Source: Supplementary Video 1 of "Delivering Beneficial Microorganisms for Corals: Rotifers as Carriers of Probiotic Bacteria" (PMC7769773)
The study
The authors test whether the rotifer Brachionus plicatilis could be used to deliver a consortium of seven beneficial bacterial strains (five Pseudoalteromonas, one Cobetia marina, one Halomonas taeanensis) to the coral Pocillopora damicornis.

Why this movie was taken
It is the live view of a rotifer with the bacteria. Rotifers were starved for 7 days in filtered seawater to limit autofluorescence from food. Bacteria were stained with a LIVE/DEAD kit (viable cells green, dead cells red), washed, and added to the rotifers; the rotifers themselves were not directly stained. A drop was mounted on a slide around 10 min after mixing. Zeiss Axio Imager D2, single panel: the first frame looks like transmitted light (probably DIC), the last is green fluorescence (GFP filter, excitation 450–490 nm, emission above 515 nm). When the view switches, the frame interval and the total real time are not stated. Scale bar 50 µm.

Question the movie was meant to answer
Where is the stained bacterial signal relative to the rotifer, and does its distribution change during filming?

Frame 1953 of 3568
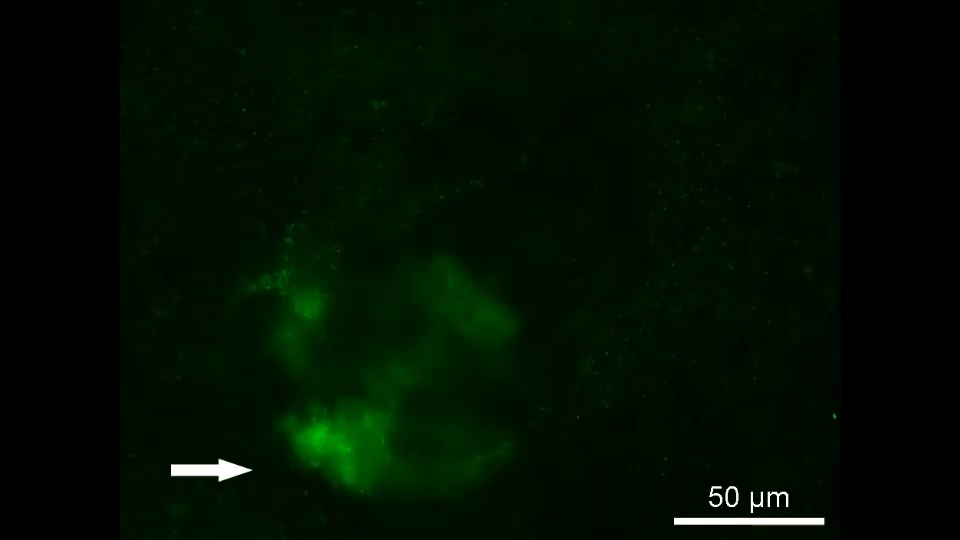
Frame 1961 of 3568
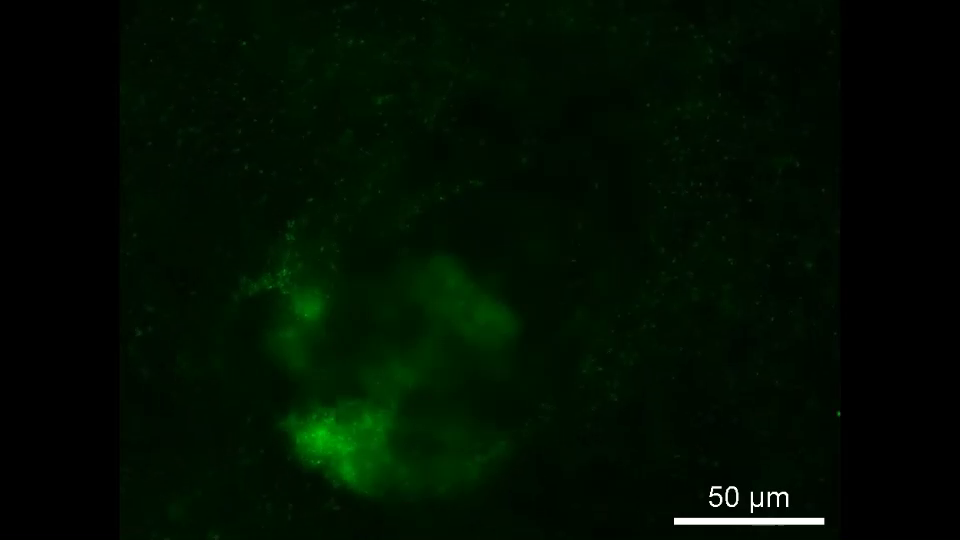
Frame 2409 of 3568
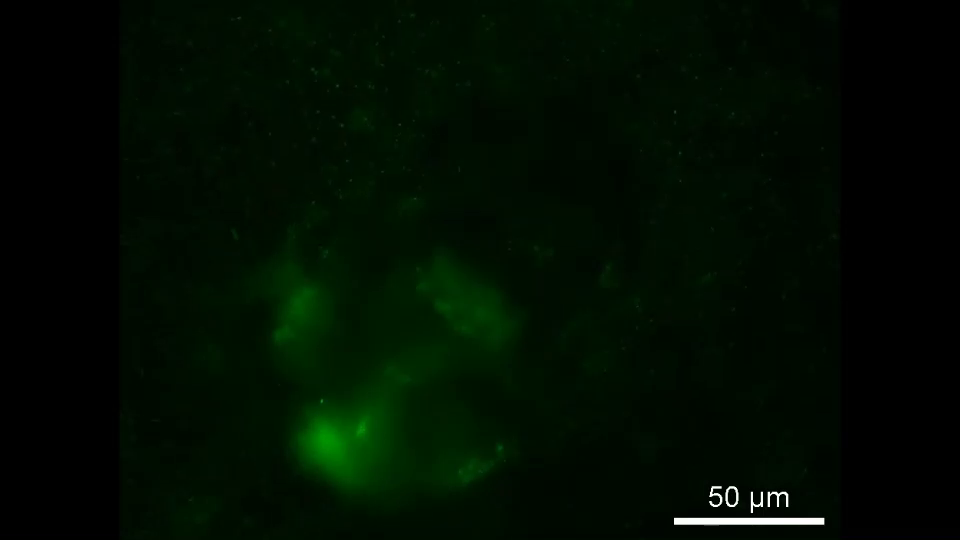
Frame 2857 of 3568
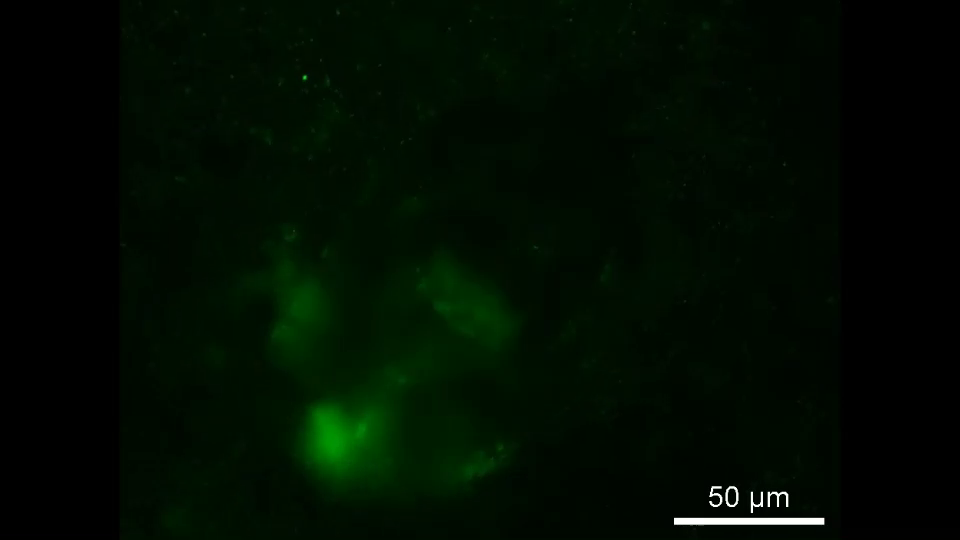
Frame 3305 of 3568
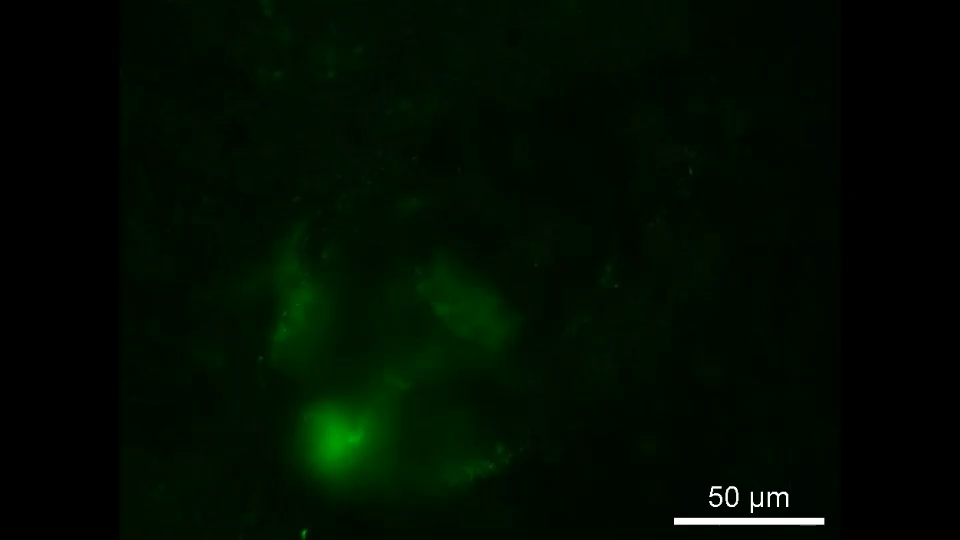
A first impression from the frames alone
The held bacterial deposit may have shrunk: fewer cells at a roughly comparable focus late in the movie. Frames: separate cells resolve in both deposits at 1953–1961 and again at 3255. At 3255 the patch looks narrower on its outer side, by a few µm by eye, and far fewer satellite cells show along the flank. The diffuse outline also looks more compact from about 2645 on. Established knowledge: shear from a ciliary current can erode loosely attached cells. Inference: the deposit may slowly lose cells to the current or by uptake, which would qualify the summary's 'no net change'. Unmatched focal planes and bleaching could produce the same appearance. If real, it bears directly on how stable the bacterial load is on the carrier.

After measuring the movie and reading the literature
Bacterial clump beside rotifer narrows, loss unproven
In one filmed rotifer, the clump of stained bacteria beside its head pulled in by about 5 µm on the outer side while keeping nearly all its light, so the movie shows a change of shape or position and gives no clear evidence that bacteria were lost; the 'fewer cells' impression comes mostly from comparing different focal planes.

Stated first: this is one bacterial mat on one animal in one movie. A truly plane-matched comparison cannot be made, because the late part never returns to the sharp plane of frame 2035 and the best landmark match is about 0.79. Nothing here tests a cause.

The first reader suspected that the deposit beside the rotifer's ciliated head lost cells. The outline does narrow. Its outer left edge moves in by about 5 µm while nearby landmarks mostly hold still. Its radius falls from 11.8 to 9.6 µm, and 150 of 158 late frames lie below the smallest of 62 early frames, including the sharply focused ones; under other assumed display gammas the count is 125 to 158 of 158. Half-peak area falls from 435 to 256 µm² between two chosen stretches, but this measure is weaker: the best-focused early frame already reaches 297 µm² against a late median of 286, and only 94 of 158 late frames go below it. The left rim also partly recovers after 3351, where only 22 of 36 frames stay under the early minimum.

Cell loss is not supported. The frames compared are at different depths. At better-matched planes, resolved spots are 28.9 early and 34.4 late in the patch, 21.7 and 27.1 on the flank, while a sharper early plane gives 70.5 and 43.3. Against 1933-1951 the flank is slightly lower late (32.3 to 27.1), within scatter. Patch light relative to the midbody rises from 1.87 to 2.01, and rises at every gamma tried. Without bleaching correction it falls 11-14%. The midbody is probably ingested stained bacteria, since the starved control is dark, so it is an imperfect standard and a modest loss cannot be excluded.

In earlier DIC frames the deposit is a granular mat beyond the corona outline. Its tip stays at 255-274 px in 30 frames across repeated focus sweeps. Change is seen only in the fluorescence part, in steps near focus excursions and then slowly. Tightening, folding or tilting of the mat fits. Cilia, secretion, blue light and movement of the slide are all untested causes.

The paper calls accumulation seemingly stable and measures none of this; all its figures were opened. The other movie cannot test it. A rotifer biopolymer said to trap particles is a distant parallel. What remains is a modest lead: in this animal the mat's shape was not fixed, while its amount was not shown to change.

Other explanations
1. Net loss by erosion or uptake (first reader): about 12%. For: the rim loses light; absolute patch light falls 11-14%; flank spots slightly lower than at 1933-1951. Against: patch/midbody rises at all four gammas tried and inner light rises. Loss balanced by arrivals, or midbody fading faster than the mat, is not excluded.

2. Focus or depth alone explaining the narrowing: about 20%. For: half-peak area overlaps between early sharp and late frames; no late sharp plane; imperfect landmark match. Against: radius in 150 of 158 late frames is below all 62 early frames, which include the sharp plane; patch correlation at best match is 0.19-0.27, against a median 0.72 for early pairs, though those passed a stricter match. For the 'fewer cells' part alone, focus is about 85% likely.

3. Bleaching alone: about 3%. Uniform bleaching cannot shrink a self-normalised outline or raise the peak.

4. Other or undecidable: about 10%.

Causes of a real change, none tested: (a) focus drive or coverslip movement, since steps coincide with focus excursions, although repeated DIC focus sweeps left the tip in place; (b) corona movement, ciliary current or secretion; (c) a response to blue light, since the tip was steady in DIC and changed after the switch, but with no later DIC or dark control.

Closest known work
PMC7769773 (opened): nearest; the same movie, describes accumulation as seemingly stable. What is left as new: in this one movie the mat's outline changes, which qualifies 'stable' for shape but not for amount.
PMC12154537 (opened by keyword): states that the rotifer biopolymer Rotimer serves to trap and fix colloidal and micro-structured particles; work on Euchlanis and Lecane. Same: particle trapping by rotifers. Differs: no bacteria-Brachionus clump or time-lapse in the passages read.
PMC4337318 (not opened, abstract only): limits of SYTO9/PI staining.
PMC3751302 (not opened, abstract only): pilidium larva ciliary feeding.

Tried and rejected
Direct comparison of 1953-1961 with 3255: rejected, different planes. Spot count as a loss measure: focus dominates (28.9 to 70.5 within the early segment). Half-peak area as sole evidence: rejected after the overlap with sharp frame 2077; radius and light fractions used too. Gamma sensitivity run at 0.5, 1.0, 1.8, 2.2: radius conclusion holds mostly (125 to 158 of 158); half-peak area does not hold uniformly (139, 94, 47, 48 of 158). First DIC edge measure (249, 230, 225) contradicted a steady tip because isolated spots were included; redone on the main connected piece, 255-274 px over 30 frames. The late-late correlation reference had no pairs and that line failed. Cannot be run: z-matched stacks, second animal, killed animal, dark control. Searches found no match.

